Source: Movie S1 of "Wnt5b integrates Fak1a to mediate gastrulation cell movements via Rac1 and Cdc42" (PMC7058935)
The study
The authors reduce focal adhesion kinase Fak1a in zebrafish embryos with a translation-blocking antisense morpholino (tMO1), and study cell movements during gastrulation and how Fak1a relates to Wnt5b signalling.

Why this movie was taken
It is one of two movies (S1 and S2) of the running front of involuting prechordal plate cells, made to compare embryos injected with 5 ng of a random control morpholino (N-25) with embryos injected with 5 ng of fak1a tMO1. The text does not say which movie is which; S1 is probably the control, but this is unsure. Live dechorionated embryo in 1% low-melting agarose, 75-90% epiboly stage, single-panel greyscale DIC with a 63x water immersion objective and no fluorescent marker. One frame every 10 s for 10 min (61 frames). The white arrow at top right is not explained for the movie; it probably marks the anterior direction. No scale bar or clock is printed.

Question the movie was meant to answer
How do individual prechordal plate cells move in this embryo, in what direction and how far, and what protrusions do they make?

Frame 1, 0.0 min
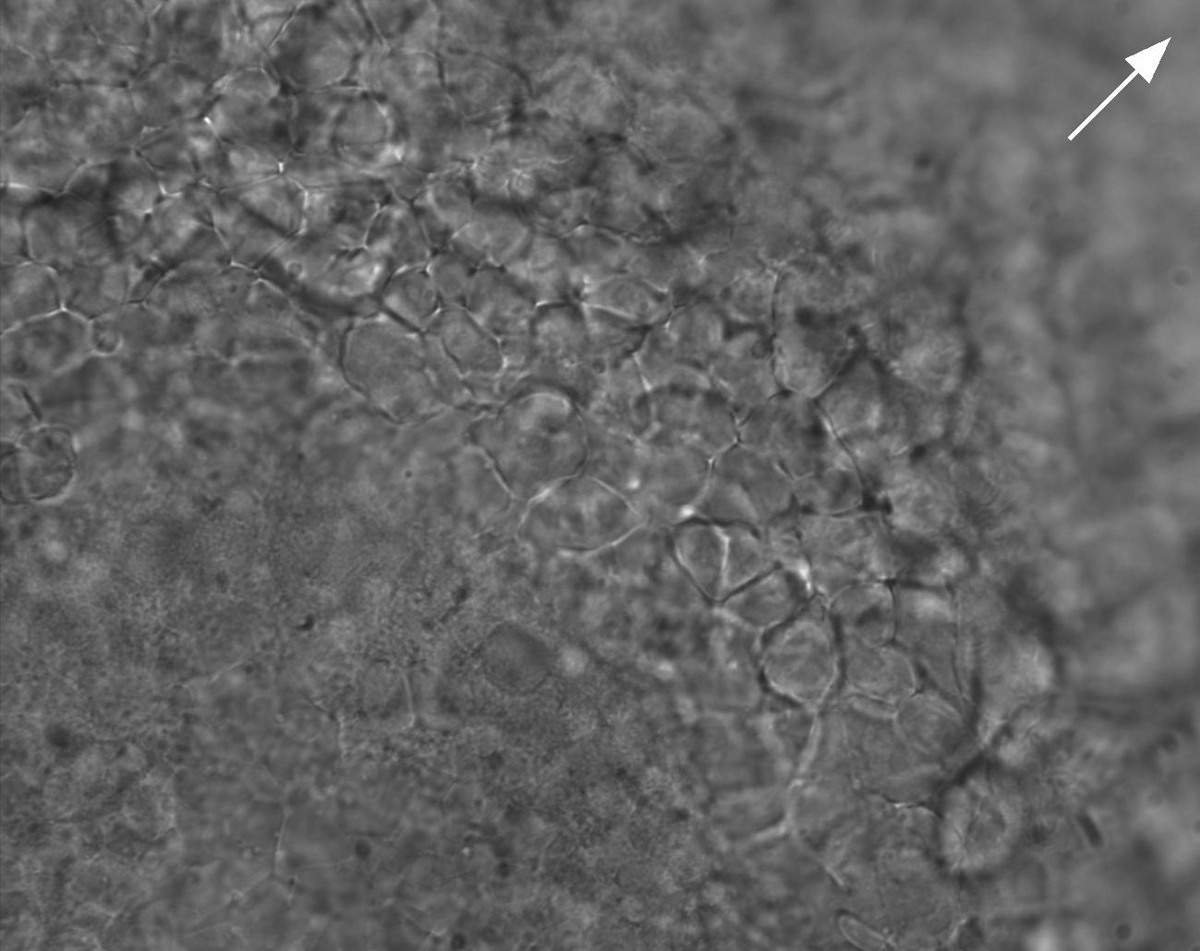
The prechordal plate is a cohesive group of mesendoderm cells that, after involuting at the dorsal margin, migrates toward the animal pole between the overlying epiblast and the yolk cell. In other zebrafish work its cells use actin-rich lamellipodia and filopodia as well as pressure-driven blebs (PMC2994655), and Wnt-Frizzled/PCP signalling is needed for those protrusions, permissively rather than as a steering cue (PMC6365057). Fak1a is a kinase acting at integrin-matrix adhesions and could couple protrusion to traction, so lowering it tests whether migration depends on that link. Which morpholino this embryo received is not stated; calling it the control is only an assumption.

At this moment the cells form a crowded but rather narrow band, with rounded to polygonal bodies pressed along shared borders. DIC shows membranes but not molecules, so the tight contacts suggest adhesion without identifying it. Toward the arrow, probably anterior, the band gives way to blurred tissue outside the focal plane, so the front's true edge is only partly resolved. The companion movie, by contrast, opens on a thick sheet of cells with a sharp, continuous leading edge. On the opposite side of the band, the finely granular area with few cell outlines is probably yolk cell surface. Two abutting cells sit apart from the band beside that area. Some cells near the front have angular or tapered margins, but a single frame cannot tell protrusions from stretched contacts.

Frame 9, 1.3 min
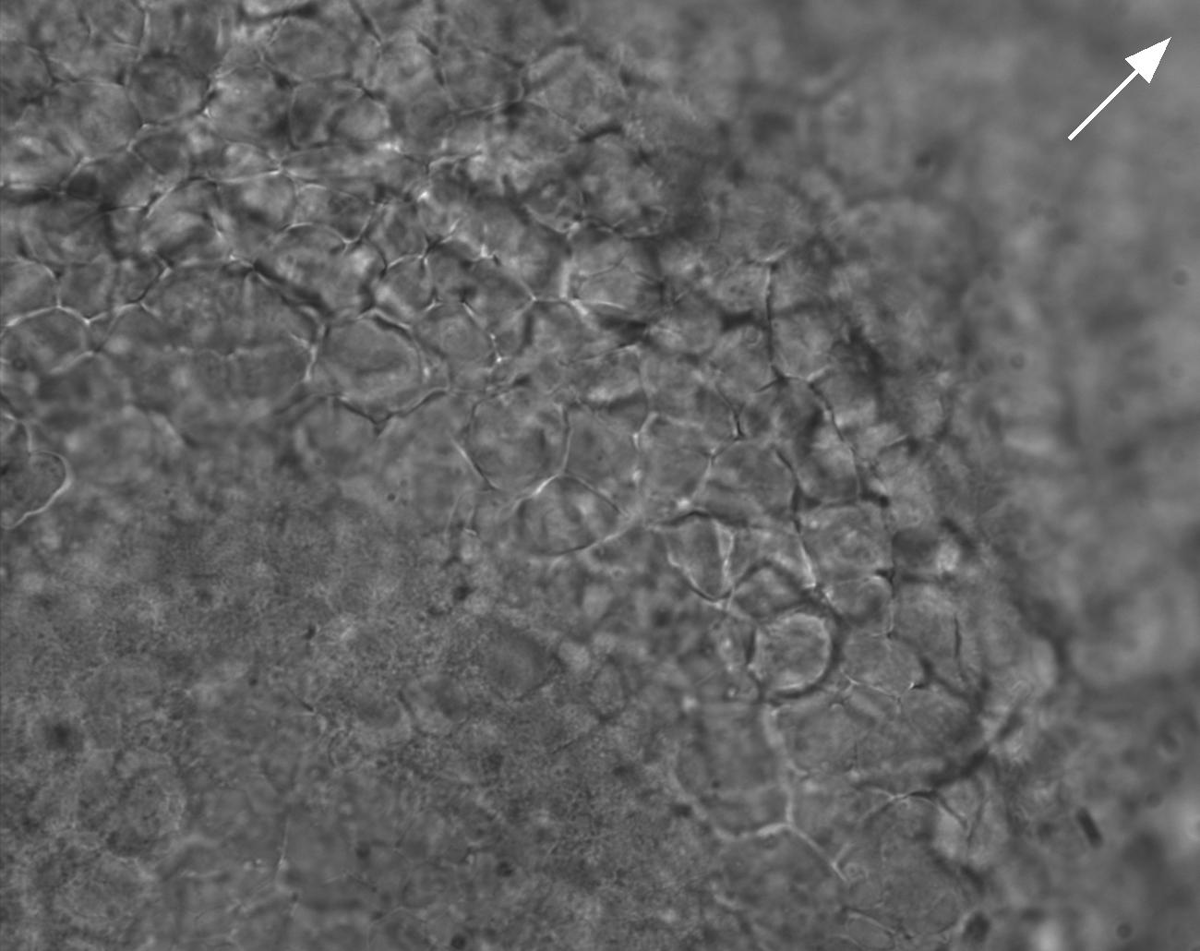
Over this first 1.3 min the prechordal plate cells hold together and already drift as a group, by about a tenth of a cell diameter. Nearly all of the band moves the same way, mostly across the arrow and slightly along it, while the granular yolk surface does not share the movement. Wild-type prechordal plate cells at this stage advance 2-3 micrometres per minute toward the animal pole (PMC6365057), so movement this slow and oblique is not what a straight anterior march would look like. Recognizable neighbours, including the round cell and the two abutting cells just animal-ward of it, keep nearly the same relative positions.

Within the band, some cells change from rounded to more angular as contacts straighten and meet at sharper vertices. Actomyosin tension acting through cadherin junctions probably drives this, although crowding could do the same.

The clearest protrusions are on the isolated cells beside the granular area. One pushes out a small spherical bulge at about 0.5 min, which changes shape from frame to frame, and a larger smooth lobe replaces it within 10-20 s at 1.3 min. Rounded, fast and reversible bulges like these fit blebs, pressure pushing the membrane off its cortex, although no actin marker shows the cortex here. No sustained protrusion is resolved at the front.

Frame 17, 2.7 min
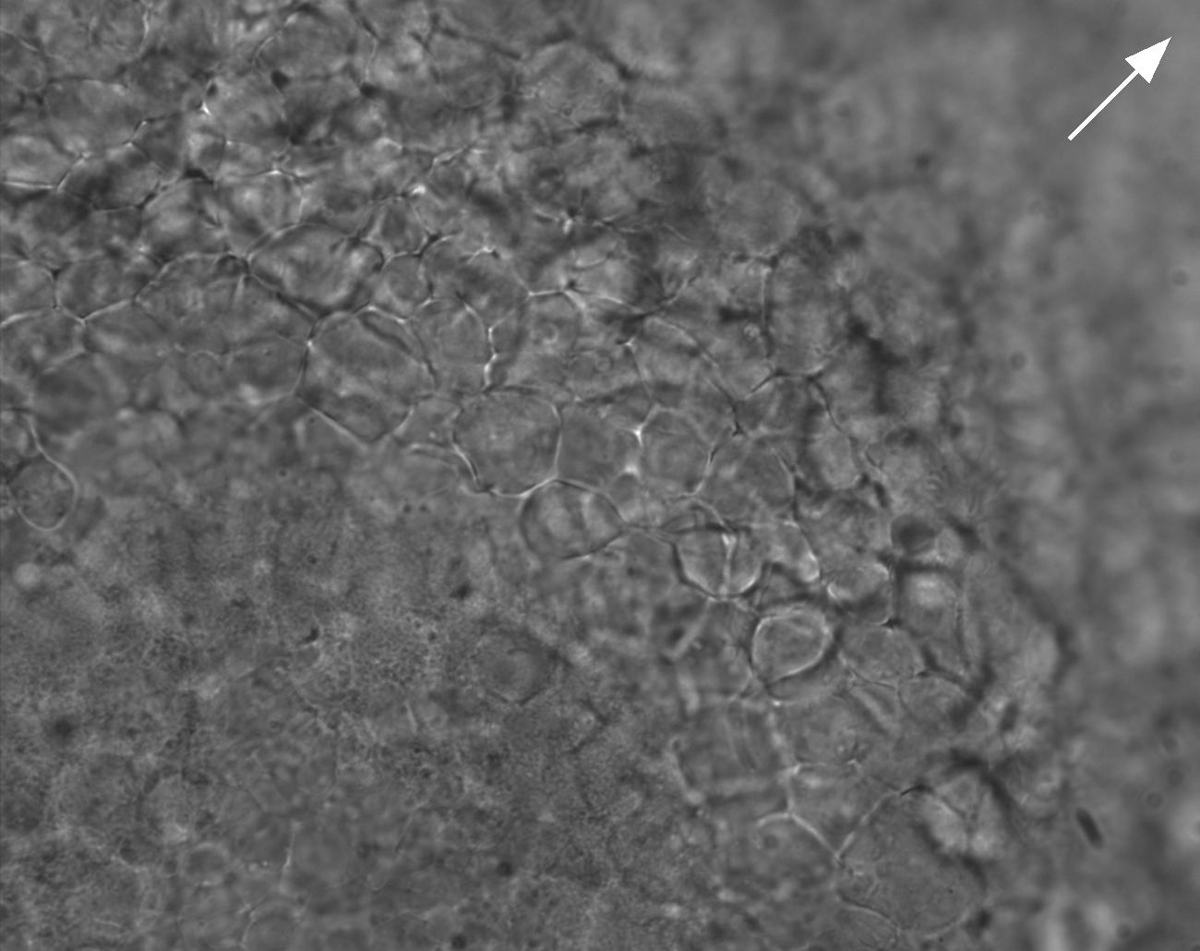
The prechordal plate cells keep drifting slowly together, again by roughly a tenth of a cell diameter over these 80 s and obliquely to the arrow, so the group is moving even though the step is easily mistaken for jostling. Neighbour relations largely persist, probably through cadherin contacts.

The cells are still changing shape. The round cell becomes slightly egg-shaped, narrowing toward one neighbour, and edges a little toward the junction at the base of the abutting pair. A nearby cell on its vegetal-lateral side shows a smoother, rounder free outline. Cortical actomyosin tension competing with adhesion could produce both, although cells tilting through the focal plane could as well.

Fine, ray-like texture near the front margin could be thin filopodia or ruffles on cells just out of focus, but I cannot trace one extending and retracting.

The isolated cell beside the granular area continues to bleb. Its smooth lobe of 1.3-1.5 min breaks down into a small knobbly remnant by about 2.0 min, and a new rounded lobe takes its place by 2.7 min. A bleb collapsing as the cortex refills it, followed by another, fits this better than a fixed free edge passing through focus. The cell body stays beside the same partner, so the blebbing does not move it.

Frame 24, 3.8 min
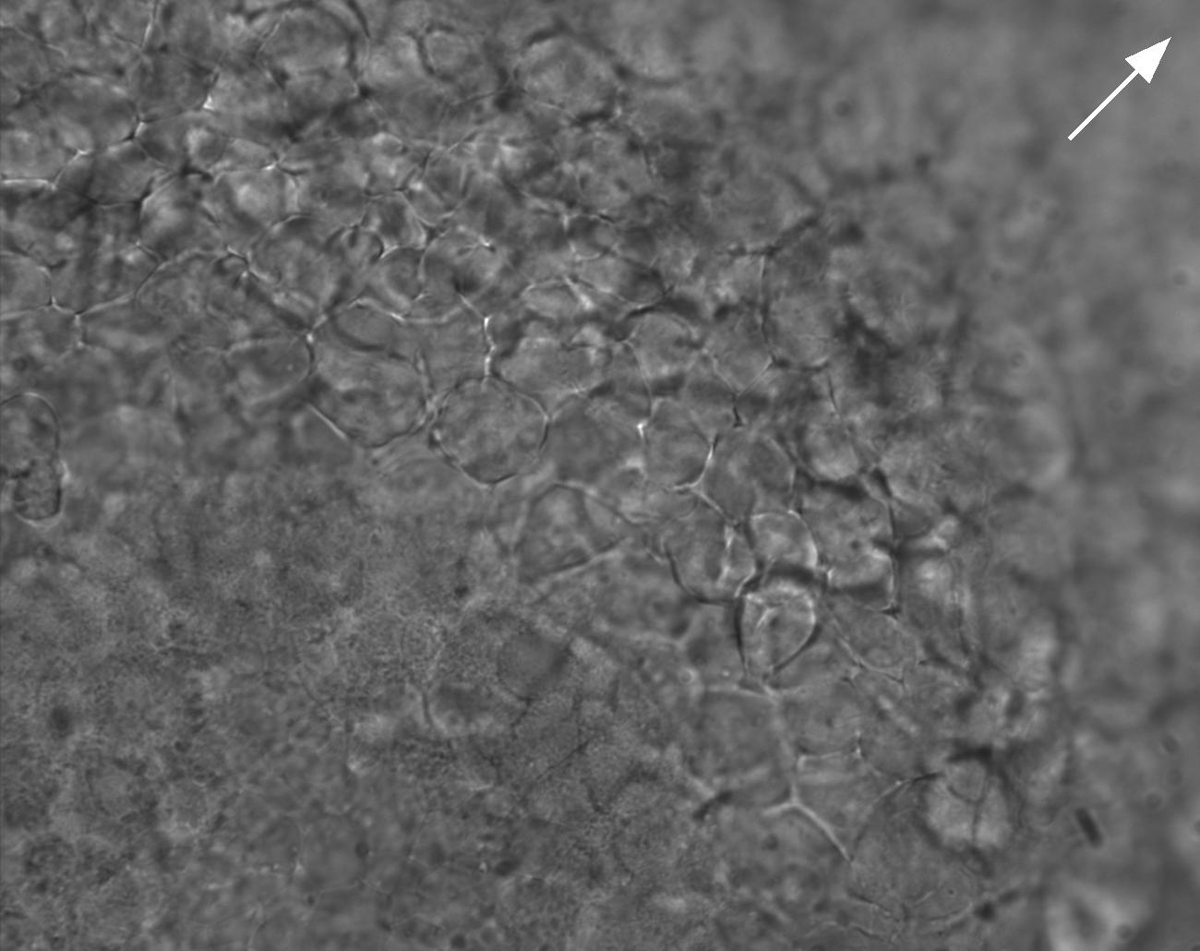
One prechordal plate cell now moves relative to its neighbours, so the band is rearranging internally as well as changing shape. The formerly round cell extends its broad end toward the abutting pair while its opposite tip stays near the same junctions, stretching the body into a teardrop. Between 3.2 and 3.8 min it closes on the pair's basal junction, and the small wedge-shaped cell that first lay between them is no longer seen there. The slow, asymmetric change suggests the start of a neighbour exchange, with the cortex pulling the body forward against an adhesive tail. Squeezing by neighbours could do the same, since no protrusion is resolved at its broad end. One member of the pair meanwhile narrows and the other broadens, consistent with local pushing and pulling.

The band as a whole continues its slow drift, oblique to the arrow, at about the same pace.

Beside the granular area, rounded lobes form and merge around the isolated cell, first on one side and then another, before two stacked bodies are seen at 3.8 min. Two neighbouring cells, both blebbing, explain this better than a constricting cell.

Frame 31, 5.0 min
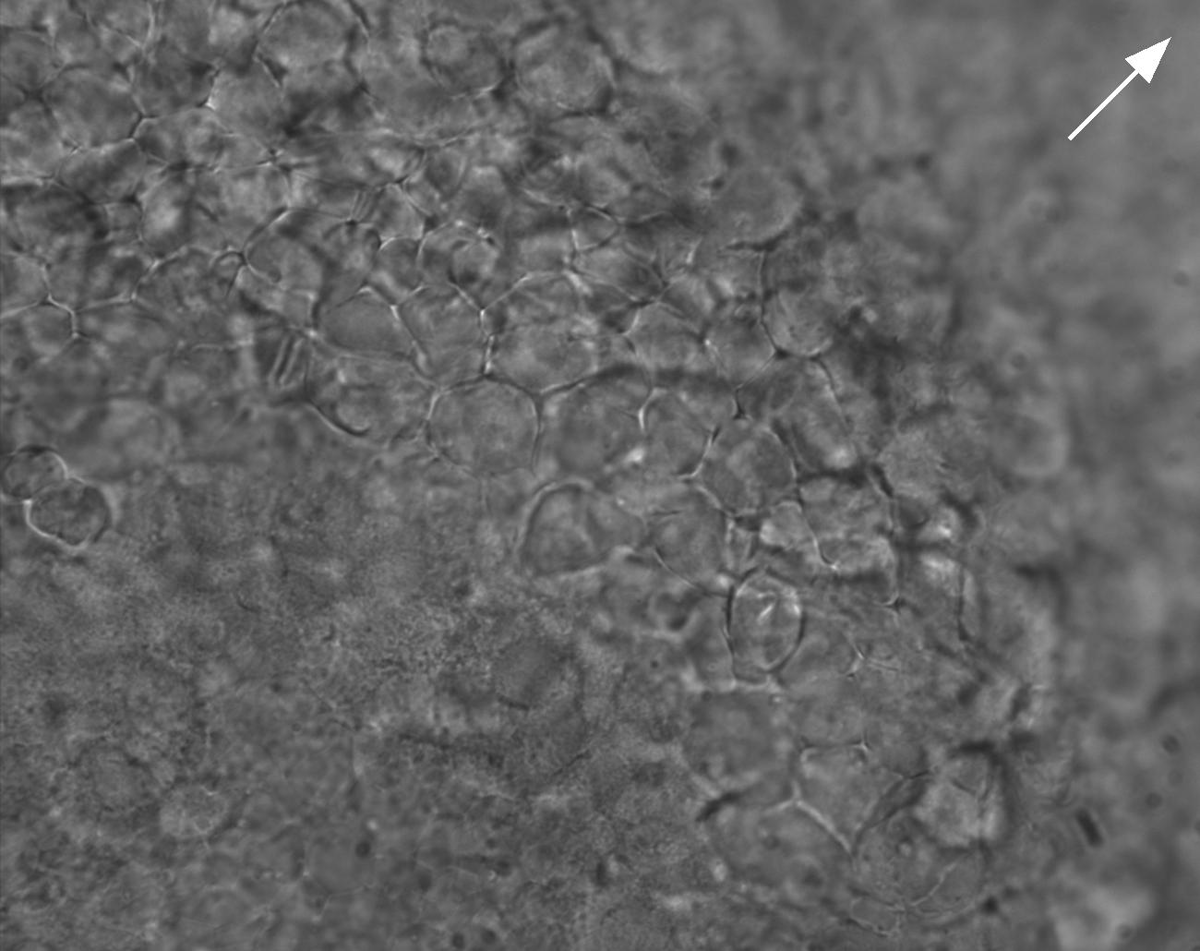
The teardrop-shaped prechordal plate cell rounds off its pointed end and keeps sliding past its neighbours. Its body becomes a narrower, smooth oval that moves about a tenth of a cell diameter closer to the base of the abutting pair, even after the group's own drift is taken into account. Losing the tip is therefore what a cell would do when it lets go of an old contact during intercalation, although neighbours squeezing it sideways could have the same effect. One member of the pair shrinks to a narrow sliver as this happens.

The two isolated cells beside the granular area bleb most plainly now. In the lower one, a rounded lobe inflates within about 20 s near 4.3 min; from 4.7 min a broad bulge swells from one side, with the former cell edge still visible as a line inside it. That double contour fits membrane lifting off an older cortex. The bulge pushes the outer edge out by roughly a third of a cell diameter, so most of the apparent shift is swelling. The upper cell makes smaller knobs at the same time.

The cells in the band stay joined and continue to drift slowly and obliquely. No leading-edge protrusion can be resolved ahead of them.

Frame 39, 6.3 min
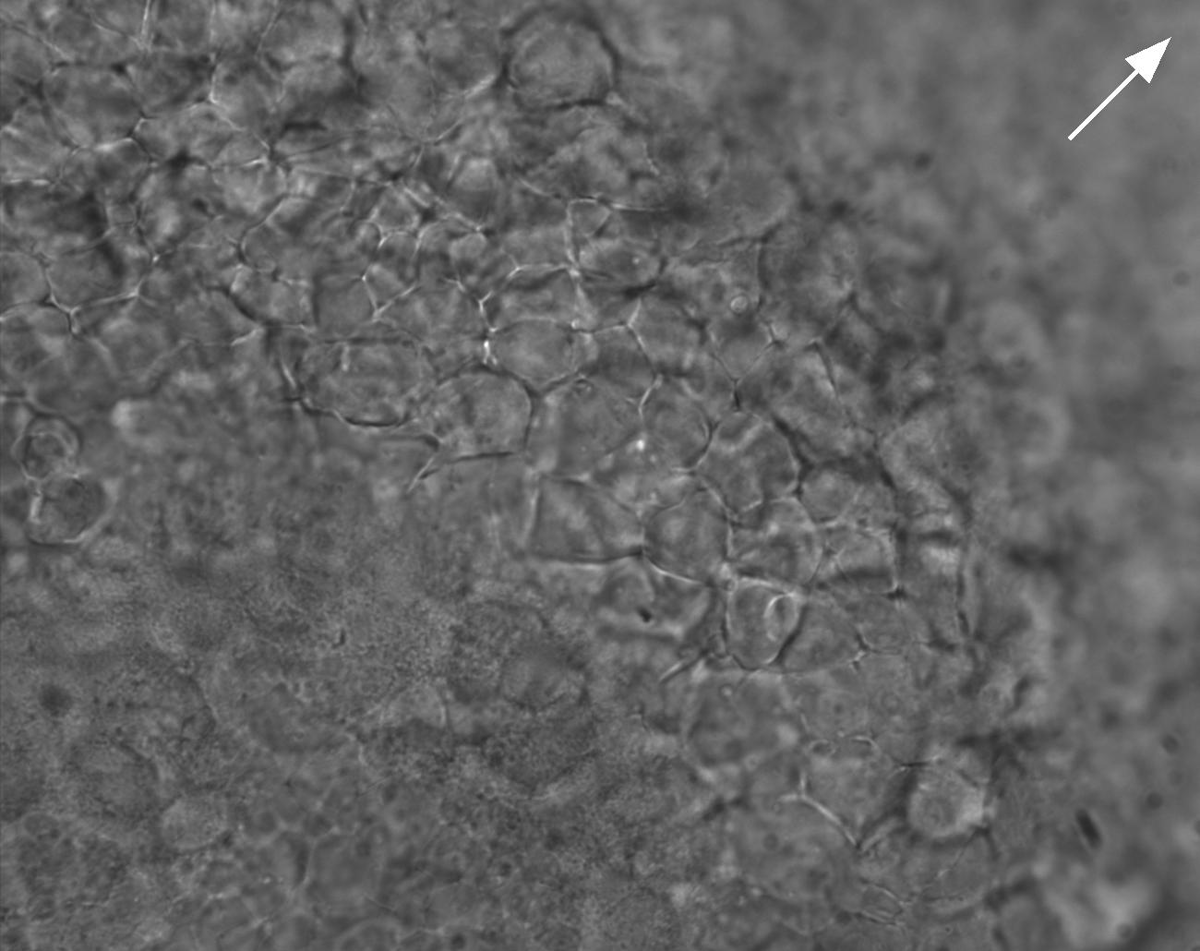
The prechordal plate cells pack together as they continue their slow oblique drift, again about a tenth of a cell diameter over this interval. The oval cell loses its smooth free outline and becomes shorter and blockier from about 5.5 min, with a flat border against the pair's base, while a rounded cell nearby, nearer the yolk surface, becomes triangular with a straight base. Crowding or renewed adhesion pressing the cells together could flatten these borders. The narrow member of the pair is no longer visible, so the oval cell now borders a different set of neighbours; that cell may have left the focal plane rather than been lost.

At about 6.2 min a slender, pointed extension appears from the small, dark cell squeezed on the yolk-facing side of the blocky cell, and by 6.3 min it is nearly a cell diameter long, directed away from the arrow. A thin protrusion and a stretched trailing tail both fit, and a finer one appears briefly nearby. Appearing this quickly, it could also have come into focus.

The isolated pair keeps blebbing: several small lobes ring the lower cell at 5.2-5.7 min, a large, thin-walled balloon rises from the upper one at 5.5-6.0 min and shrinks again, and a ring remains inside its outline at the end. These are two cells, both active and neither travelling.

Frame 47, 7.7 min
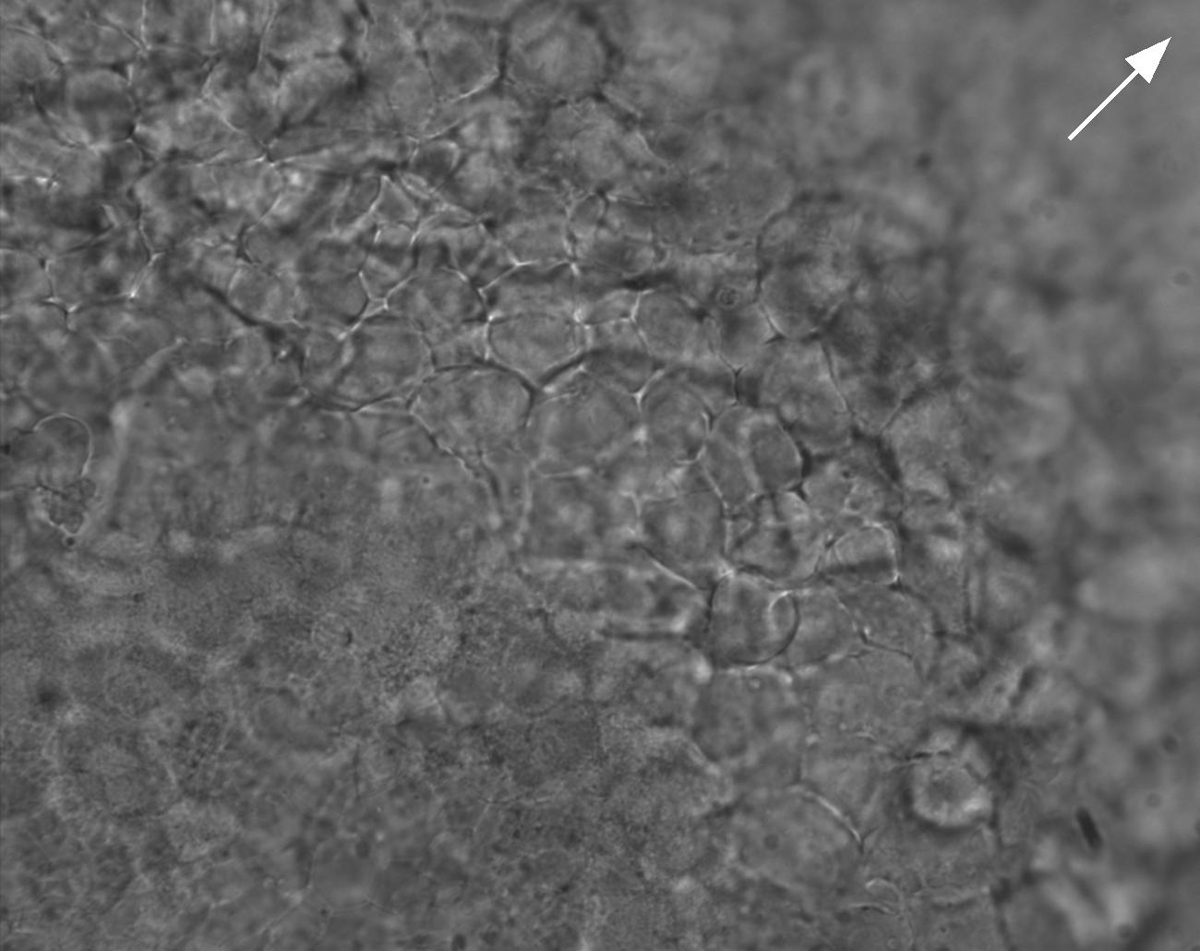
The prechordal plate cells keep reshaping against one another while the band carries on drifting slowly, mostly across the arrow with a smaller component along it. The long extension on the yolk-facing side swings through tens of degrees toward the band, thins and is lost by about 7.2 min, and the small cell that bore it stays pressed against the blocky cell. It therefore did not pull its cell body along; a protrusion or tail being withdrawn would fit.

Near the front, one rounded cell gains a clear curved internal border by about 7.2 min, leaving a crescent beside a smooth oval. A neighbour sliding over or under it, or wedging alongside it, is the likeliest cause. Division is possible, but no rounding up or furrow ingrowth is visible. Another cell close by has a smooth, domed margin from about 6.7 min that persists through the interval with its corner anchored. That is long compared with the blebs on the isolated cells, so cortical tension rounding a free edge is at least as likely as a bleb.

In the isolated pair, lobes grow and shrink within tens of seconds. The upper cell becomes a broad, thin-edged dome while the lower breaks into small knobs. Vigorous blebbing explains both; if the knobby cell is fragmenting, early cell death is another possibility.

